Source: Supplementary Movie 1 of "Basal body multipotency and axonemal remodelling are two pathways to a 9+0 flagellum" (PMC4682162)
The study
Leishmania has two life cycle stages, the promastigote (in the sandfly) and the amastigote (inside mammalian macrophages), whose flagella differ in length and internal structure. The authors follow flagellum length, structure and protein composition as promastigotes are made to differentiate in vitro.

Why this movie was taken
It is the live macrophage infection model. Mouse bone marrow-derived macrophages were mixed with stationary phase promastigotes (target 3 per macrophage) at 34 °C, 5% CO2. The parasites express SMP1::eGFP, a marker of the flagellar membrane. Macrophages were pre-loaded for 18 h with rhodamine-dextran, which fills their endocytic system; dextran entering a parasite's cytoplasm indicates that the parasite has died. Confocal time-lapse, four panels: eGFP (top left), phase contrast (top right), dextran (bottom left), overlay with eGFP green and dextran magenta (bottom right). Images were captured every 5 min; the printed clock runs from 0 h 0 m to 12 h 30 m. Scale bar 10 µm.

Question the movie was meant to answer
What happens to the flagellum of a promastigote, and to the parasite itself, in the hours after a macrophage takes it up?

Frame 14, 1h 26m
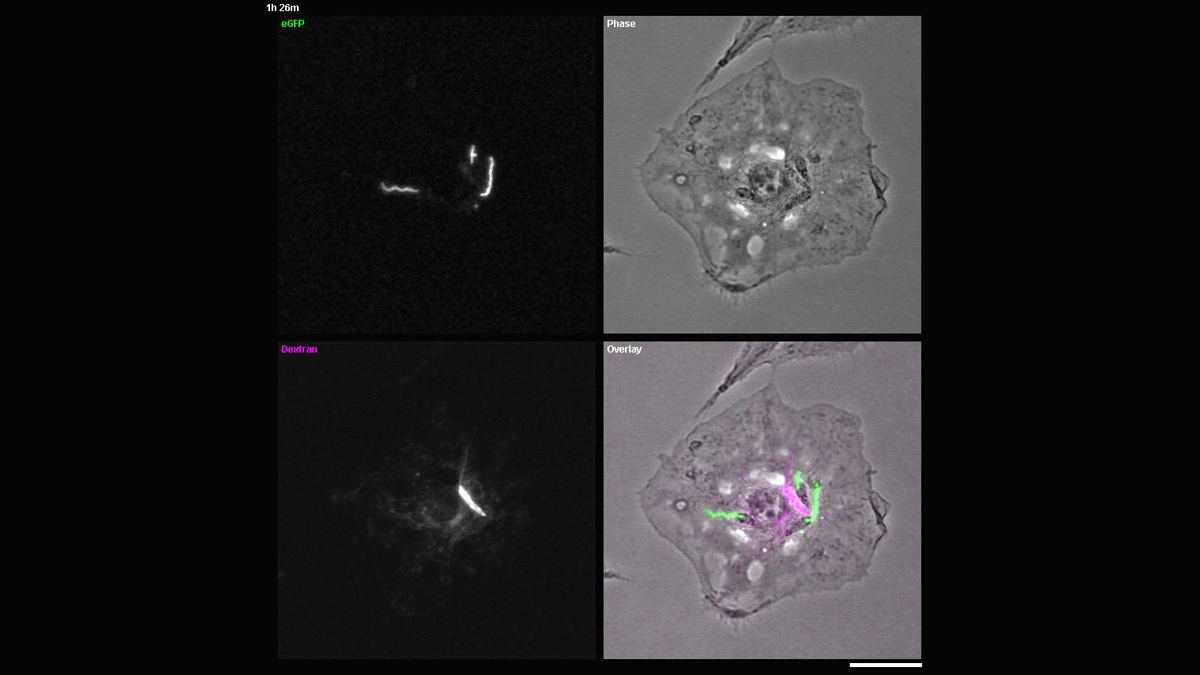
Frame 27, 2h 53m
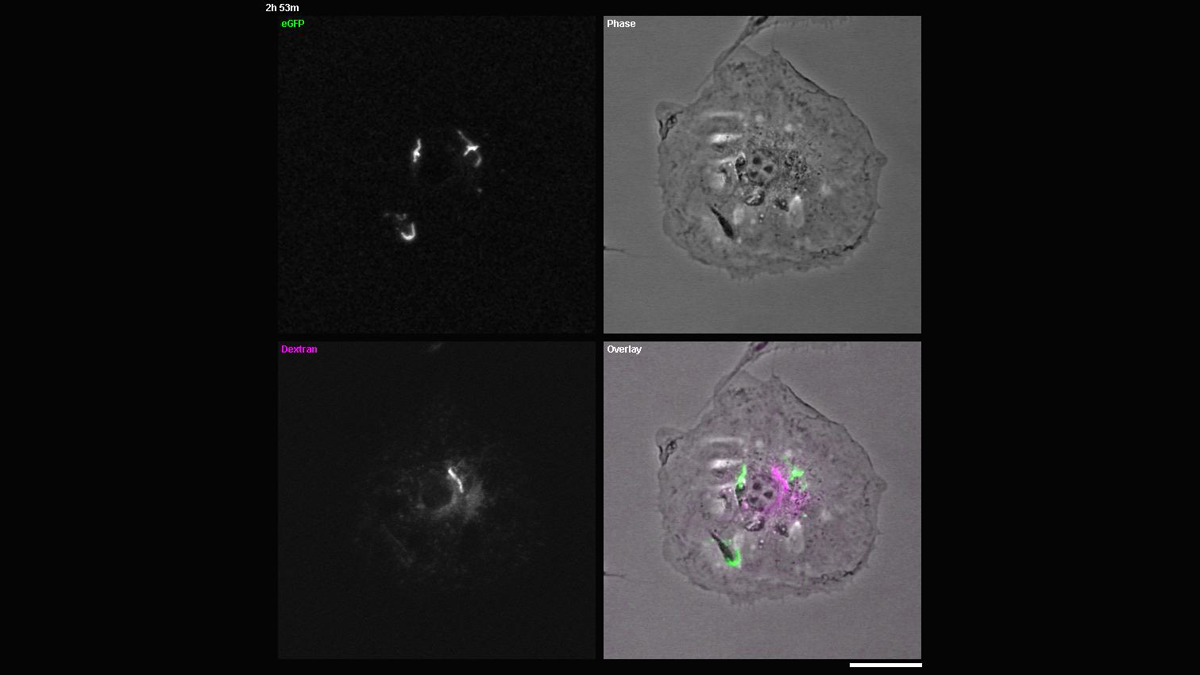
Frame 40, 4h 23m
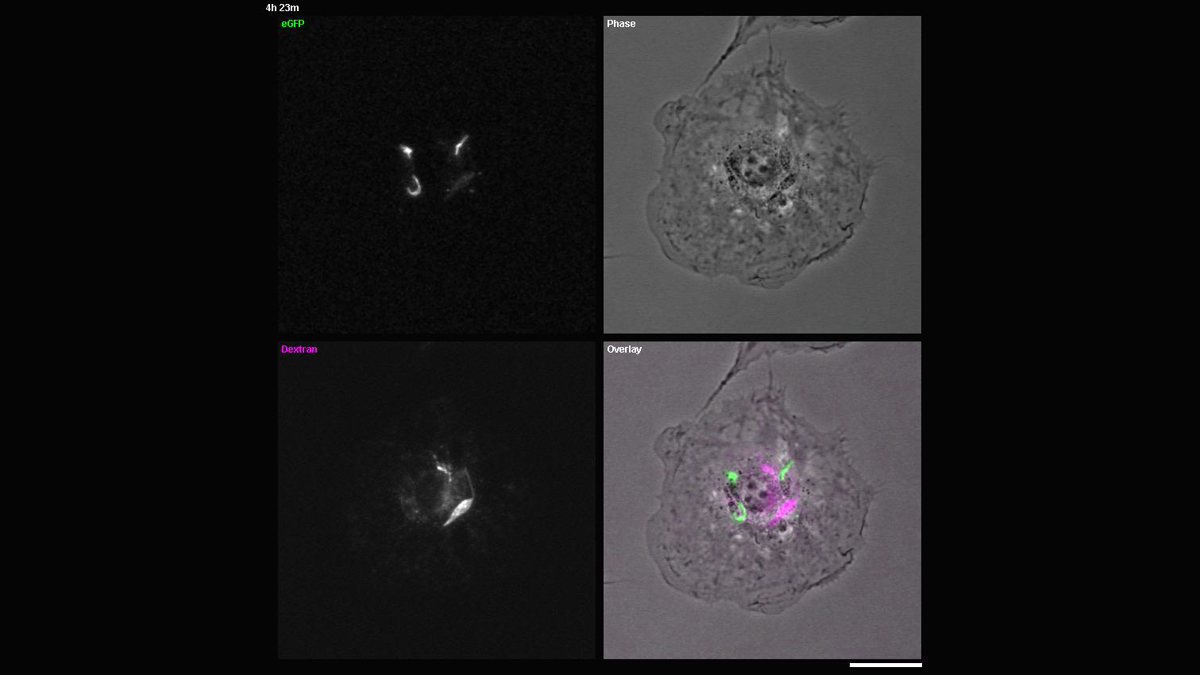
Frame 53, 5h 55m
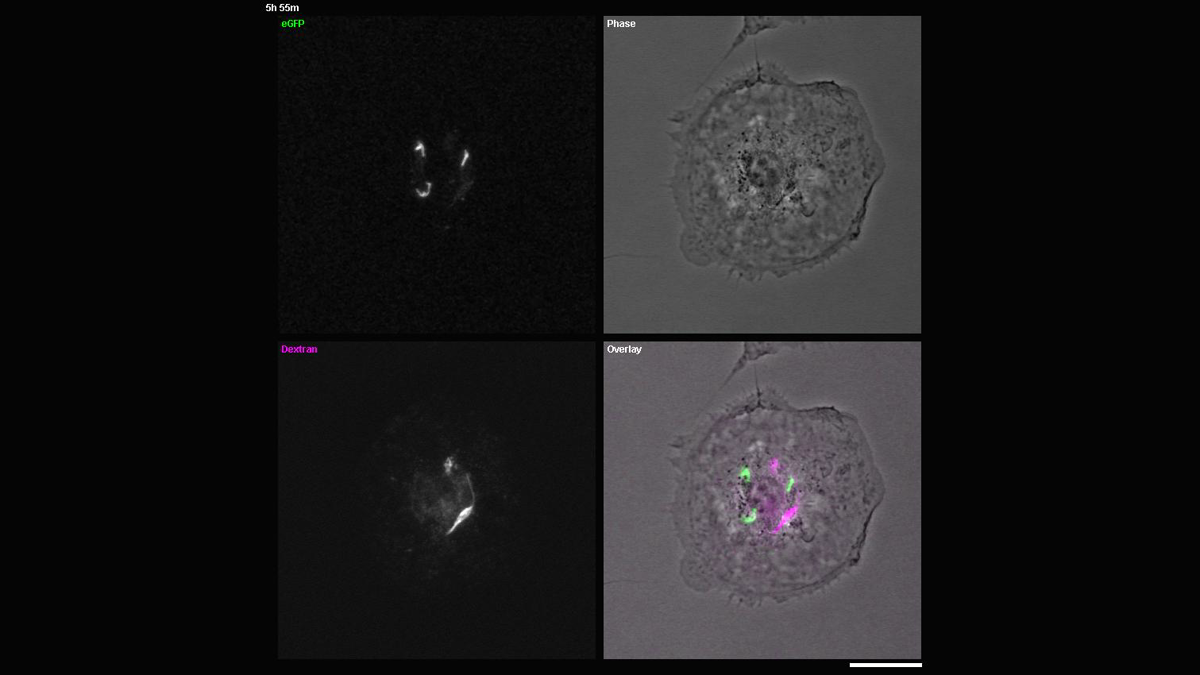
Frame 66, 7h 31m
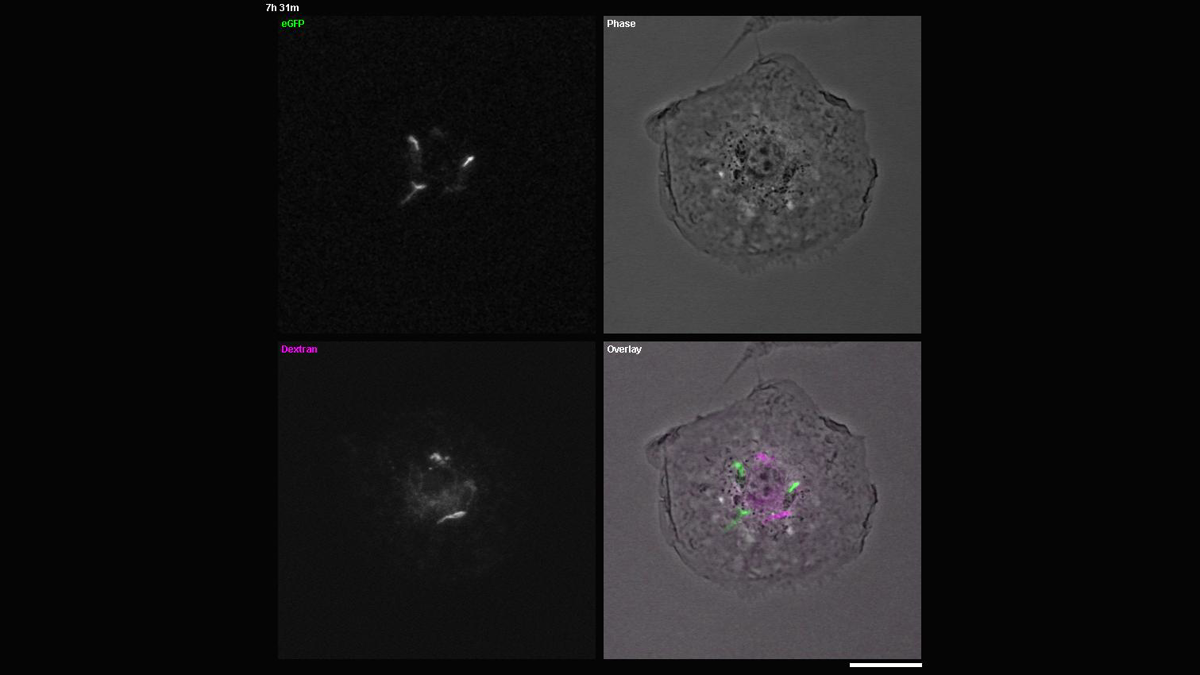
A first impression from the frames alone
Surviving flagella end near the same length, about 2 µm, although they shorten after different delays. Seen: the older flagellum beside the nucleus falls from about 5.5-6 µm to about 3 µm by 2 h 53 min. The newcomer, inside by 2 h 40 min, still opens to about 7.5 µm at 6 h 2 min, then measures about 5 µm at 7 h 31 min and about 2-2.5 µm after 10 h 53 min. The third shows only about 3 µm from the start. All three finish near 2 µm in the same host cell. Inference: uptake alone does not set the start of shortening. A parasite-intrinsic state such as cell-cycle or metacyclic stage, or the maturation of each vacuole, may gate it, with a common stopping length. Folding and tilt in one plane confuse individual lengths.

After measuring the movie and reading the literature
Engulfed parasites shorten flagella at different speeds
Inside one macrophage, the two surviving Leishmania that could be measured lost their long flagella at about threefold different speeds and all three kept a stub of about 2 µm, roughly the part that sits inside the parasite's pocket; the paper already reports varied speeds and this endpoint, and the apparent delay of one flagellum rests on a thin tail that may be only membrane.

The two tests that would decide the first reader's idea, an axonemal marker and a vacuole pH probe, cannot be run on this movie. What follows counts three survivors in one macrophage, of which two could be timed.

When a macrophage engulfs Leishmania promastigotes, the long swimming flagellum is withdrawn. The first reader saw survivors end with equal stubs after different delays. The equal stubs hold in 3 of 3: 1.9, 1.7 and 1.9 µm over the last ten frames, although a looser threshold reads 2.3-3.2 µm. A separate delay is shown in none.

What differs is the speed. The left parasite falls from about 5.9 µm at 1.2 h to 2.35 µm at 3.8 h. The latecomer can be traced to 7.6 µm at frame 54 and about 3 µm at frame 78. Fitted rates are 0.47-0.98 per hour against 0.20-0.39 per hour, without overlap in six threshold and plateau settings. The third is folded at first and then merges with a dying neighbour, so it cannot be timed.

The delay rests on the latecomer's long readings. In 4 of 4 traced frames its flagellum is bright for 3-4 µm and then drops to a thin tail, while the left parasite's is bright throughout. The tail is no wider than the rest, which speaks against simple defocus. The same laboratory reports that flagella shrinking inside macrophages release SMP1-labelled strands resembling membrane tubes, citing this paper. I infer that the tail is one, at about 60%. Against this, a supplementary image shows a flagellum still carrying an axonemal protein along most of its length 6 h after uptake. Also against me, the bright part alone stays at 3.5-4.0 µm for about 2.5 h before shrinking to 2.2 µm, so a short lag in this one parasite is not excluded.

The stopping length has an ordinary reading. SMP1 also marks flagellum inside the pocket, penetrating 1.5-2 µm into the cell. The paper measures only the part outside, so its zero is our stub.

The paper already states that rates varied widely, decelerated and did not depend on starting length in 38 parasites, until nothing extended beyond the pocket, and plots four of them. Control by cell-cycle state or vacuole maturation is untested here, and the other movie shows no uptake.

This is an ordinary finding. The only lead is one flagellum whose thin tail persisted for hours.

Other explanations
1. True lag gated by vacuole maturation or parasite state. For: N traces 7-8 µm up to 3.5 h after entry and its bright part is flat for about 2.5 h. Against: bright part is only about 4 µm by then; starting length unknown; n = 1; nothing in the movie reports pH or cell cycle. A short lag 25%; the proposed gate untested.
2. Folding and tilt alone. For: N swings 5.8-8.0 µm within ten frames. Against: projection can only shorten, so long readings are minima; A stays near 2 µm for about 60 frames. 10% as whole cause; it makes C's start unknowable.
3. Tail is an intact axoneme lying out of focus. For: single confocal plane. Against: no widening in 4 traced frames. 15%.
4. Tail is a thinner but axoneme-containing distal flagellum, for example after losing its paraflagellar rod. For: Supplementary Fig. 2c. Not excluded, 20%.
5. An actively sensed 2 µm stopping length. Against: it matches pocket depth. 5%.
6. Bleaching or threshold drift. Intensity does fall, but thresholds relative to each object's peak give the same end and the same order of rates. 5%.
Rivals overlap and do not sum to one.

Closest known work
PMC4682162 (source, opened), nearest: variable rates and a shared pocket-internal end are stated and plotted for this experiment. Differs: rates, not lags. Left as new: nothing established; only N's persistent thin tail.
PMC6282073 (opened): SMP1-labelled plasmaneme-like strands released by shrinking flagella in macrophages, citing the source paper. Differs: no per-parasite lengths or persistence in the passages read.
PMC4760377 (opened): SMP1 signal penetrates 1.5-2 µm into the cell anterior. Differs: about pocket structure.
PMC9024700 (opened, review): flagellum shrinks until it barely emerges from the pocket; no timing in the passages read.
PMC5957336 (search abstract only): flagellar shortening in T. congolense in the tsetse fly.

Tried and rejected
A fixed low threshold merges halo and cell-body signal and overstates late lengths; replaced by thresholds relative to peak. Frames 16-26 of track C discarded as a merge with D. Exponential fits with a free plateau left N unconstrained (plateau 0 ± 2.5), so the plateau was fixed at 1.5 and 1.9 µm. A lag fit for N was not attempted: starting length unknown, readings projection-limited. My earlier statement that N shortens gradually from entry was too strong: its bright part is flat for about 2.5 h. Dextran around A and N stays low (19-46, against 80-251 in the dead bodies), so death does not explain their loss; C's reading is contaminated by the adjacent dead parasite.

